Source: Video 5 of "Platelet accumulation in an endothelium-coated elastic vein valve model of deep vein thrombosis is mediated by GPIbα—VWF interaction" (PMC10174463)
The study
The authors build a microfluidic vein-on-a-chip, a PDMS channel (300 µm wide, 120 µm high) with a valve of two PEGDA leaflets and an expanded sinus area, lined with human umbilical vein endothelial cells (HUVECs). They perfuse human blood in pulses (0 to 120 mbar, 1 Hz, against constant backflow, 37°C) and study platelet behaviour at the valve.

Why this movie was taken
It tests activated platelets with an integrin blocked. Washed human platelets were treated with thrombin (0.1 U/ml, activates platelets) and eptifibatide (9 µM, blocks GPIIb-IIIa, the fibrinogen-binding integrin), labelled with Calcein Red-Orange, returned to whole blood and passed through a "symmetrical" valve (both leaflets flexible, not equally). Single greyscale view; bright signal is labelled platelets. The authors measure each leaflet's tip plus luminal side (TL) and tip plus sinus side (TS). Scale bar 100 µm. The printed clock runs 00:00 to 12:52 min, although the paper states 5 min of perfusion; this mismatch is unexplained. Which leaflet is more flexible is not labelled.

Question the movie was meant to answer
When GPIIb-IIIa is blocked, do thrombin-treated platelets accumulate at the valve, and if so where, when and how much?

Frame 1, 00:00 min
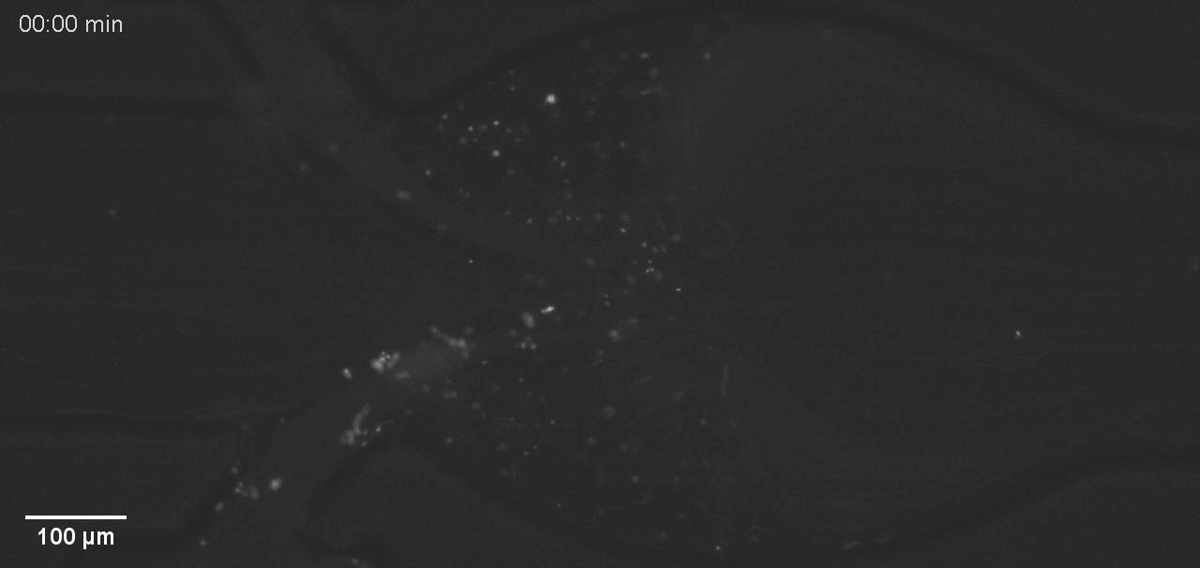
A venous valve lets blood pass toward the heart and closes against backflow. Here, two soft leaflets project from the channel walls and converge downstream, with a sinus pocket behind each. Every pressure pulse should push the leaflets apart, and the constant backflow should close them between pulses, leaving the sinuses slowly recirculating while the central jet runs fast.

Thrombin activates platelets through PAR receptors, releasing granules and switching GPIIb-IIIa to its fibrinogen-binding state. Eptifibatide occupies that integrin, so fibrinogen should no longer bridge platelets. GPIb binding to von Willebrand factor and P-selectin contacts are not directly blocked. The experiment therefore asks whether adhesion without this bridge can still build deposits. Only labelled platelets are visible; the blood's own platelets are not.

At clock zero the valve already carries platelets. Bright clumps, larger than the single spots, lie along the lower leaflet, mainly its body and luminal edge, continuing as smaller groups toward the tip, while the upper leaflet is nearly bare. This asymmetry might reflect unequal flexibility or earlier perfusion. Compact spots fill both sinuses, so those platelets are slow or attached, whereas faint streaks near the sinus mouths mark moving ones. One frame cannot separate firm adhesion from slow drift, or tell whether the clumps formed here or arrived preformed.

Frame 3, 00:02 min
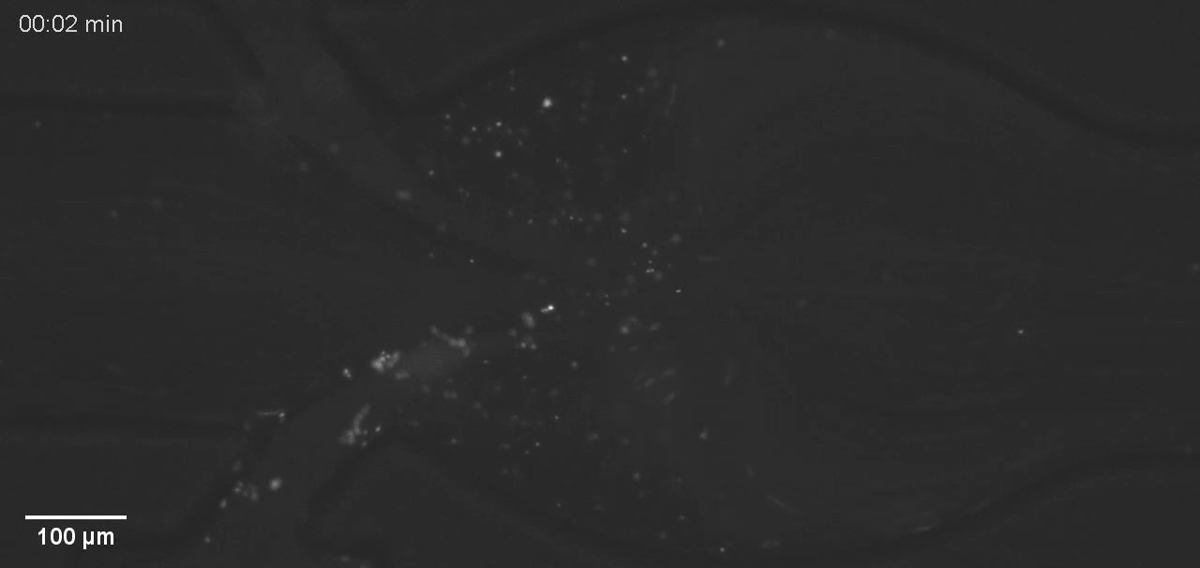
The platelet clumps on the lower leaflet are attached firmly enough to keep their place while blood runs fast past them: from the leaflet's base to near its tip, they move by about 1 µm or less over these 3 s by the clock. This holding does not require current fibrinogen bridging. It could rest on GPIb-von Willebrand factor contacts, P-selectin, or integrin bonds formed before the block was complete, and these frames cannot separate them. Several platelets by the leaflet tips also hold still.

The sinuses behave differently. In the upper one, the brightest platelet and its neighbours shift by anything from 0 to about 7 µm, and not all in the same direction, so part of that population is probably drifting in very slow flow rather than adhering. At the lower sinus mouth, platelets make short streaks that change place and angle from frame to frame, as expected where the jet drives a recirculating eddy.

No deposit visibly grows, and no leaflet movement is seen in this short stretch, so a full opening and closing has not yet tested these bonds.

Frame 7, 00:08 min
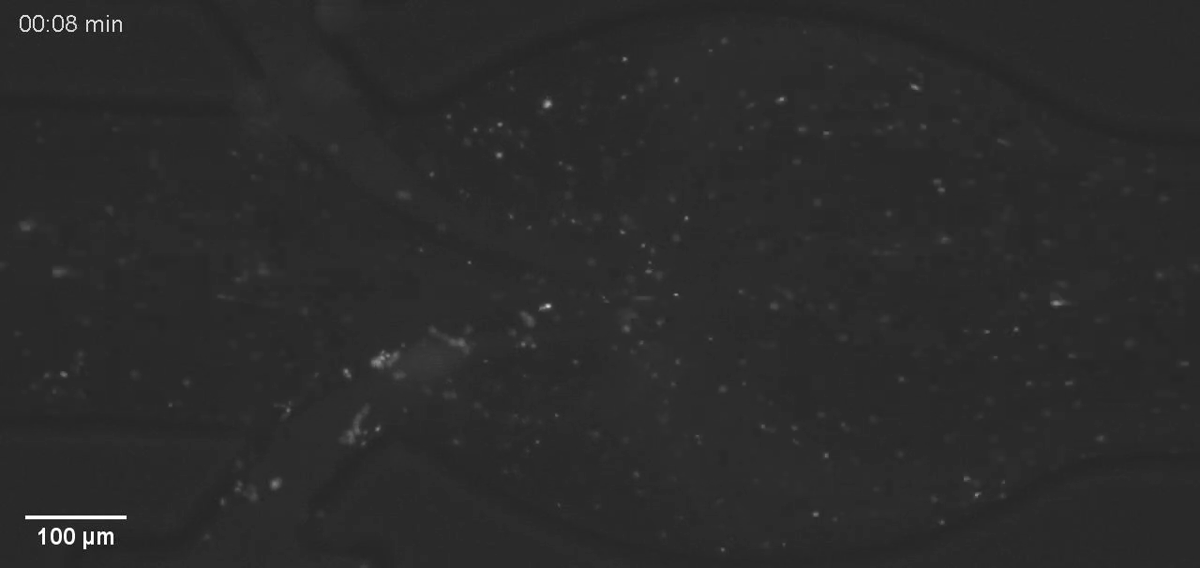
Forward flow through the valve has given way to a slow, backward phase. By 00:04, labelled platelets that had been crossing the lumen too fast to register become visible throughout the channel and open sinus as short streaks, and these shrink to near-spots by 00:08. Platelets I can follow drift backward, both toward the valve from downstream and away from it upstream. Upstream they move at roughly 40 µm/s by the printed clock between 00:05 and 00:07, and downstream at 10 to 15 µm/s, with slower movement near the walls. The low-pressure part of the pulse, which leaves the constant backflow unopposed, would probably explain this; some backflow may be leaking between the leaflets. At 1 Hz such a phase should last less than a second, so the printed clock may not run in real time.

The sudden crowd is therefore platelets in transit, not new deposition. The lower-leaflet clumps remain unchanged, and many platelets in the upper sinus stay in place, although still fluid there could also hold them.

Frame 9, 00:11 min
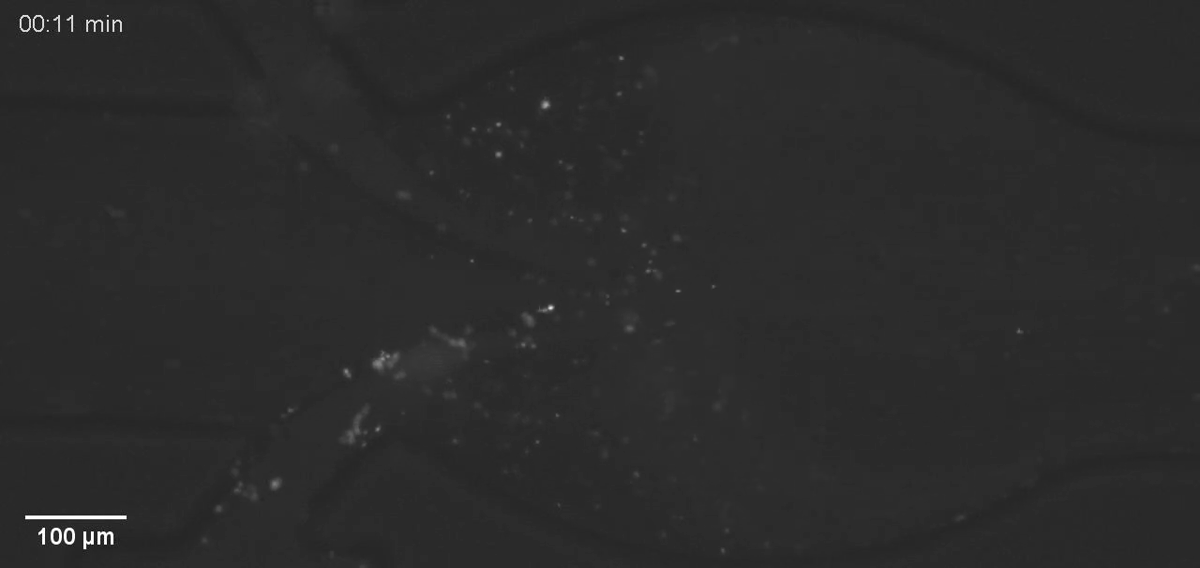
Fast flow has returned within about 1.4 s by the clock, ending the slow phase. By 00:09 the platelets that crowded the lumen and open sinus have almost all vanished, again moving too fast to register as distinct spots, and only faint smears remain. Their direction can't be read, but the next pressure pulse is the likely cause.

The restart works as a rough adhesion test. The lower-leaflet clumps keep their place and outline, so their bonds survive both the slow backflow and the return of shear. One platelet downstream also stays put while its neighbours are swept off, so it is probably attached to the channel floor or roof. Few, if any, of the slowed platelets appear to have stuck to the walls in those seconds.

Platelets also persist in the pockets behind both leaflets, with a sharp limit near the tips in the upper sinus. That edge probably separates sheltered fluid from the washed outer sinus. Most upper-sinus spots barely move, but the restart hardly stirs the fluid around them, so it does not test whether they adhere. The brightest has crept about 8 µm since 00:00, which suits suspension in nearly still blood better than a firm bond.

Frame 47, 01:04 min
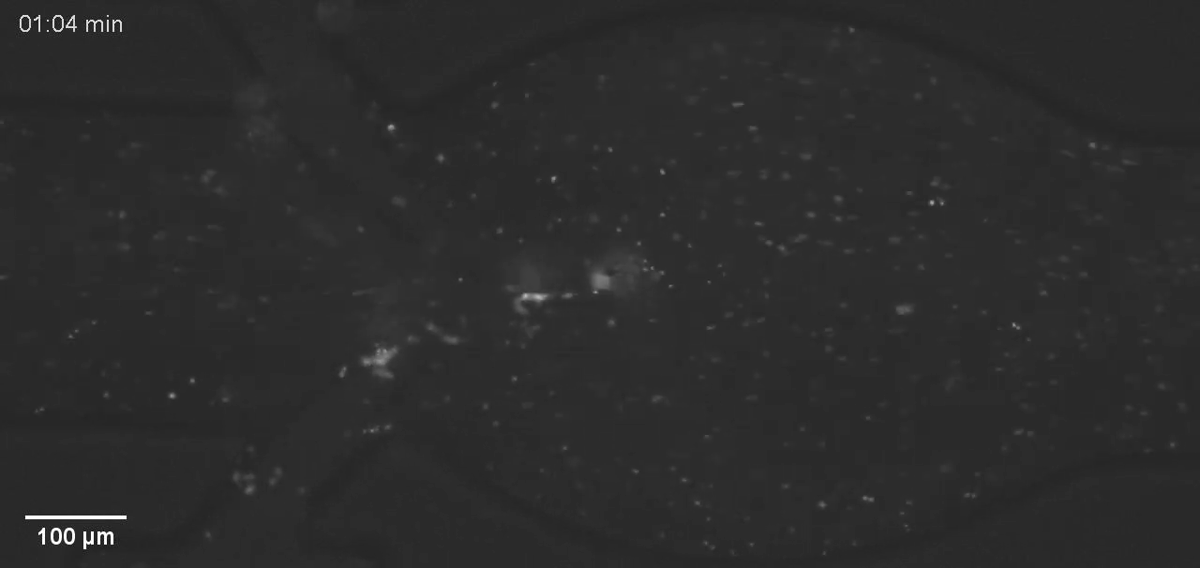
Platelets have accumulated on the lower leaflet near and at its tip, despite the GPIIb-IIIa block. Compared in fast flow, the clump short of the tip is larger by 00:53 than at 00:11, and two hazy masses now lie at the tip. GPIb-von Willebrand factor bonds might capture them, or eptifibatide may have been diluted in the whole blood. Arrival of preformed clumps is also possible.

The slow, backward phase recurs about every 14 s by the clock, and the leaflet carries its deposit as it moves. When flow slows after 00:57, the tip masses shift tens of micrometres upstream and toward the upper leaflet; their sharpening there is probably focus, not growth.

Deposits also move along the leaflet. From 00:18 to 00:36 a clump near the lower leaflet's base pulls away from its site, rounds up, travels about 60 µm along the leaflet and joins the clump on its body. Part of the local gain is therefore redistribution, and a bond here can give way without the platelets being lost to the blood.

The upper leaflet gains little. The brightest upper-sinus platelet is drawn some 150 µm deeper into the pocket, mainly during the slow phases, so it was suspended, not stuck.

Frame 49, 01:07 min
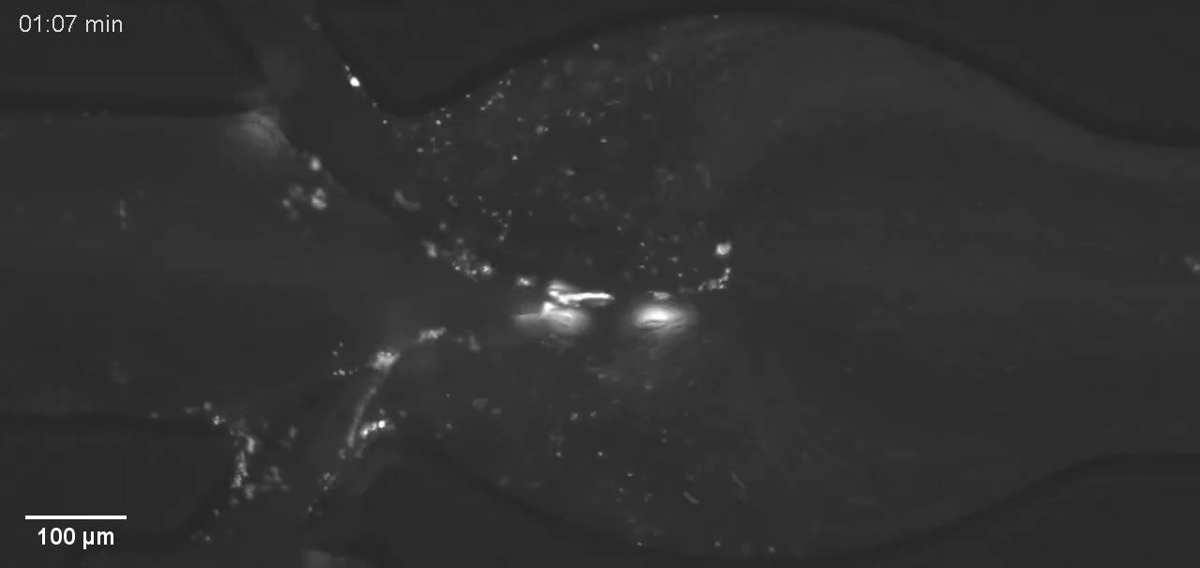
The valve now holds far more platelets, and the upper leaflet is involved. By 01:05 a much larger mass sits at the leaflet tips, with more clumps around the lower leaflet's base; by 01:07, clusters also trace the upper leaflet from its base to its free end. So much deposition at many sites within one 1.4 s step is implausible. An unmarked recording gap is the likeliest reason, with a focus change also possible, so no growth rate can be read here. Several lower-leaflet clumps match earlier positions, suggesting lasting attachment and added platelets.

Flow then changes within the visible interval. At 01:05 platelets streak through the lumen, and the tip deposit is one elongated mass; at 01:07 fast flow hides transit platelets and this mass lies in separate parts, probably because the leaflets shifted or parted. The pocket behind the upper leaflet still keeps platelets. Accumulation evidently continues despite eptifibatide, through contacts this movie cannot identify.

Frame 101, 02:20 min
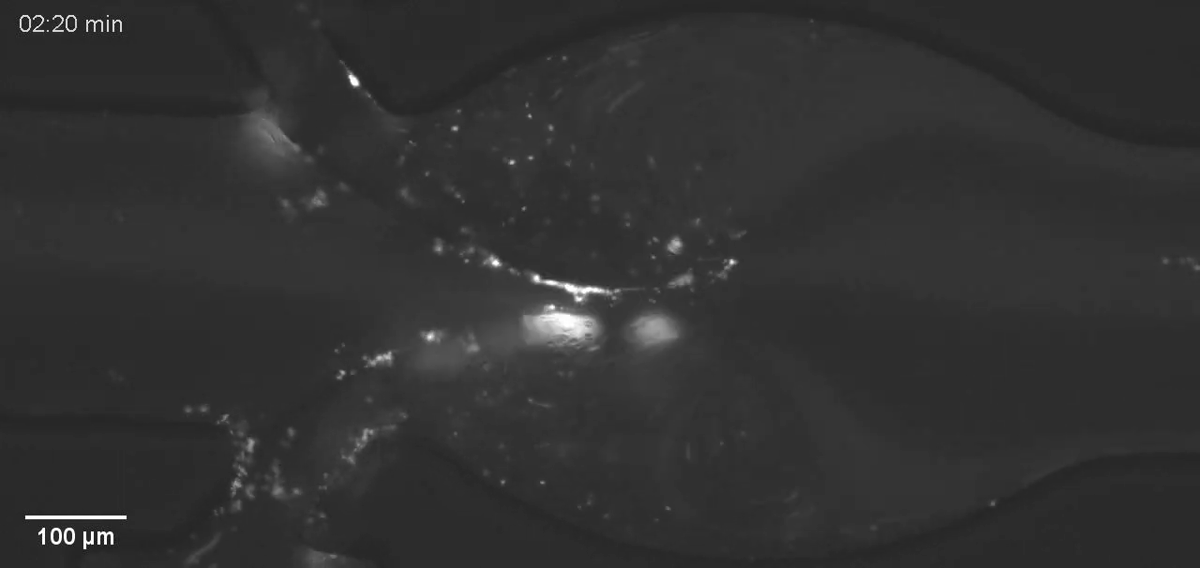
Both leaflets now hold lasting platelet deposits, and valve closure brings them together. When flow slows after 02:07, the two hazy masses at the lower tip leave their open position and shift upstream, roughly 40 µm at their upstream edge and 85 µm at their downstream edge. They close up with the upper leaflet's bright strand, which barely moves, into a single elongated mass. The lower leaflet is therefore probably the more flexible one. By 02:18 fast flow returns and the masses separate again, so the attachments survive this cycle.

Within the visible record, growth is slight: the open valve at 02:05 looks much as at 01:07. The changes come in one step near 02:15, between consecutive frames, so another recording gap is likely. A bright clump on the lower leaflet's sinus side disappears there, and afterwards the upper leaflet's strand is longer and more continuous and the upstream lower mass broader, while the downstream one is smaller. Added platelets, detachment, rearrangement and altered leaflet position could all contribute, and none can be timed. The upper sinus holds fewer platelets, so many there were exchangeable.

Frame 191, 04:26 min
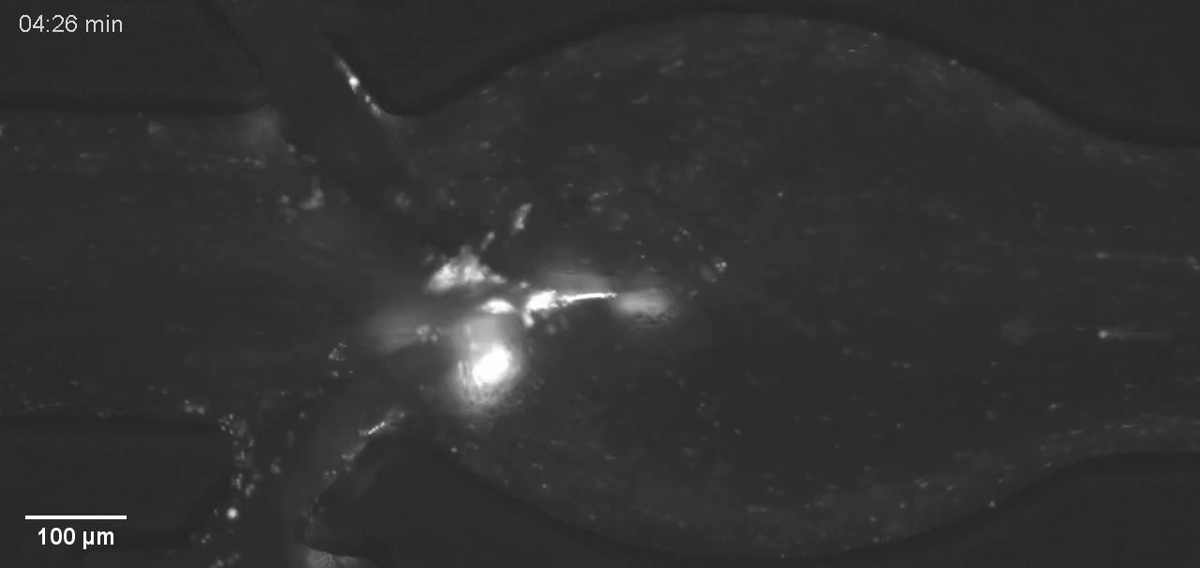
Platelet accumulation has become substantial despite eptifibatide, and its main site is now the lower leaflet. In the open valve, a dense mass roughly 70 µm long, absent at 02:20, lies just short of the tip on what is probably the sinus side. It appears in one step near 03:27, between consecutive frames, so probably during a recording gap; whether it grew there or arrived as a clump is unseen. From then on it changes little. At each closure it swings about 60 µm, mostly toward the opposite leaflet, and returns on reopening, so it is attached. Slow flow behind the leaflet could favour such a deposit.

The upper leaflet gains a compact cluster partway along, while its distal strand is thinner. The lower leaflet's former broad luminal mass is smaller, and several base clumps have faded, so deposits are also lost or rearranged. GPIb-von Willebrand factor bonds, fibrin trapping or incomplete blockade could sustain this net gain.

During closure, around 04:20 to 04:24, opposing deposits overlap, probably touching; by 04:26 the valve is partly reopened. Upper-sinus platelets disperse in closure and reappear under fast flow, so many circulate rather than adhere.

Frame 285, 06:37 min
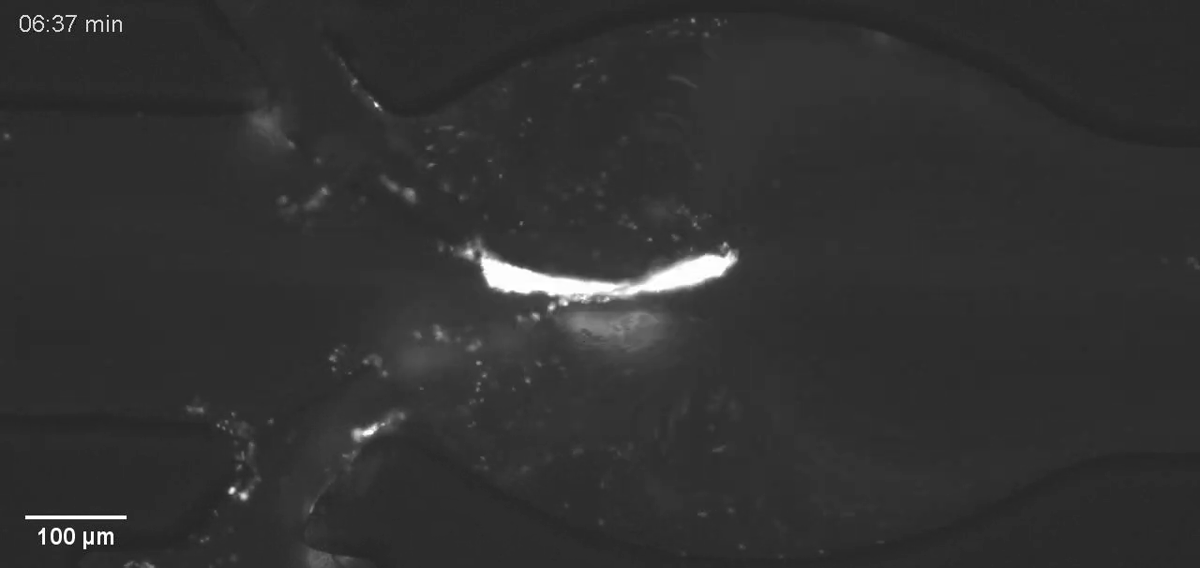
The upper leaflet now carries the largest platelet deposit seen so far, despite eptifibatide. In the open valve, a continuous mass about 250 µm long and saturating the signal runs downstream from near its tip, apparently on the luminal side. It came in two abrupt steps, a thin strand near 04:38, when the lower leaflet's dense sinus-side mass largely vanished, and a much thicker one by 05:50. Each falls between consecutive frames, probably in recording gaps, and the mass hardly grows in the visible stretches between. How it assembled is therefore unseen: it may have grown there, or aggregates may have lodged or relocated. Loose aggregates do pass, one about 80 µm long drifting in the lower sinus around 06:15.

The mass is coherent and flexible. When flow slowed between 06:26 and 06:29, it folded into a dense knot at the leaflet junction with a tail pointing upstream; after 06:34 it extended downstream again without obvious loss. It does this in most cycles, though around 06:15 its free end stays downstream. It is probably anchored near the tip and reversed by backflow, although the leaflet itself could be prolapsing. Such cohesion implies strong platelet contacts, perhaps fibrin-reinforced, or incomplete blockade. The knot partly occupies the valve gap and could hinder closure.

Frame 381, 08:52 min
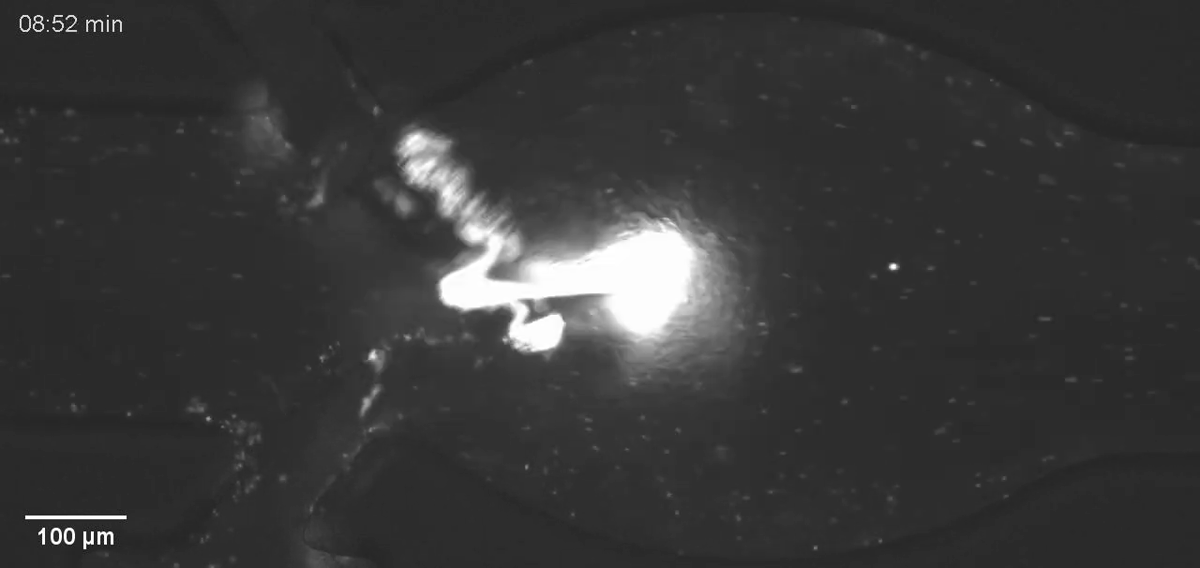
Platelets have now built one connected deposit spanning both leaflets, despite eptifibatide. It came in two abrupt steps, each between consecutive frames and so probably in recording gaps. Near 07:01 a granular coat about 150 µm long appears on the sinus side of the upper leaflet, continuing around its tip into the dense downstream mass. Near 08:12 that mass has broadened into a knob roughly 100 µm across, although saturation and glow exaggerate it, and a thin strand joins the deposit to a new clump apparently at the lower leaflet's tip.

The blood was bringing large aggregates just before the second step. At 08:07 one over 140 µm long lies in the channel upstream, and as the valve closes the backflow carries it away again, by 08:09 out of view. Capture of such an aggregate could explain the knob, but the capture itself is unseen.

The bridge holds under load: in fast flow from 08:45 the main deposit extends and hooks toward the lower leaflet's side, then retracts upstream as flow slows by 08:52, while the strand survives. Such a tether could restrict opening and obstruct closure. Fibrin, GPIb–von Willebrand factor bonds or incomplete blockade might supply this cohesion.

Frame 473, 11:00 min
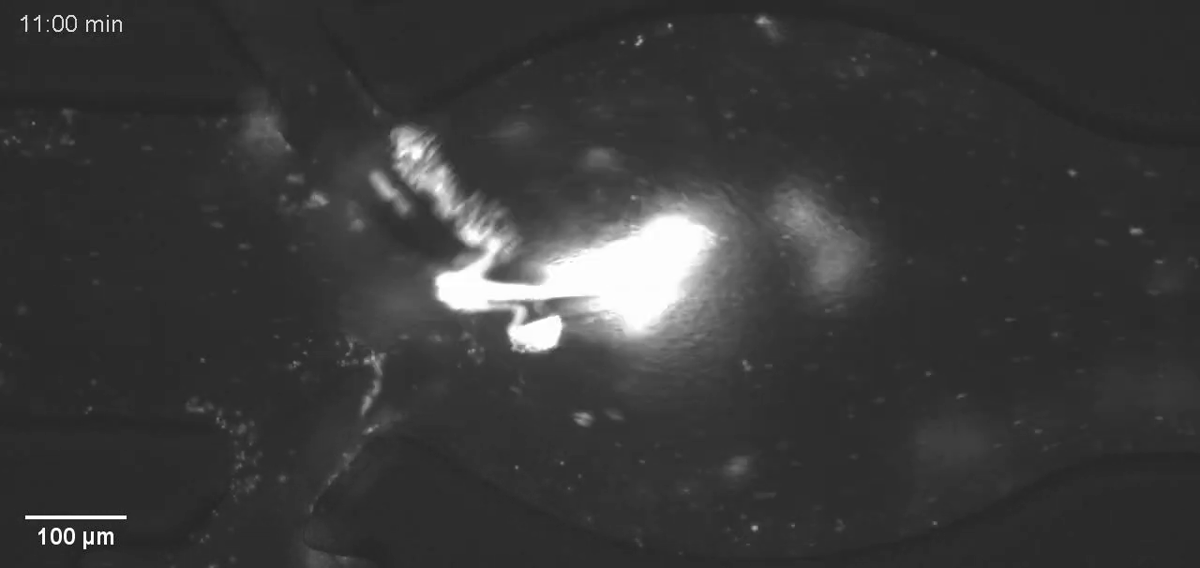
The valve deposit has kept its anchored core and a small share of a much larger load of platelet aggregates. At 10:44, still in forward flow, a smear enters the channel upstream; by 10:45 aggregates fill more than 400 µm of it, so they came with the blood rather than from the valve. During slow flow at 10:46 to 10:52 these masses drift backward, while another mass, contiguous with the knob, spreads far into the open sinus and is pushed back toward it. When fast flow returns at 10:53, bright streaks pour downstream; by 10:55 the upstream masses and most of the sinus mass are gone. The latter was probably loosely attached or merely stalled in transit, and its loss resembles embolization.

The sinus-side coat, hooked knob and strand to the lower tip survive, so the core's bonds outlast those of the newcomers. By 11:00 the core has retracted to nearly its 08:52 form, but compared at the same flow phase it covers about a fifth to a quarter more area than just before the shower. Faint out-of-focus clumps remain nearby.

Preformed aggregates therefore travel in this blood despite eptifibatide, perhaps through incomplete blockade or fibrin, and their capture can enlarge the deposit.

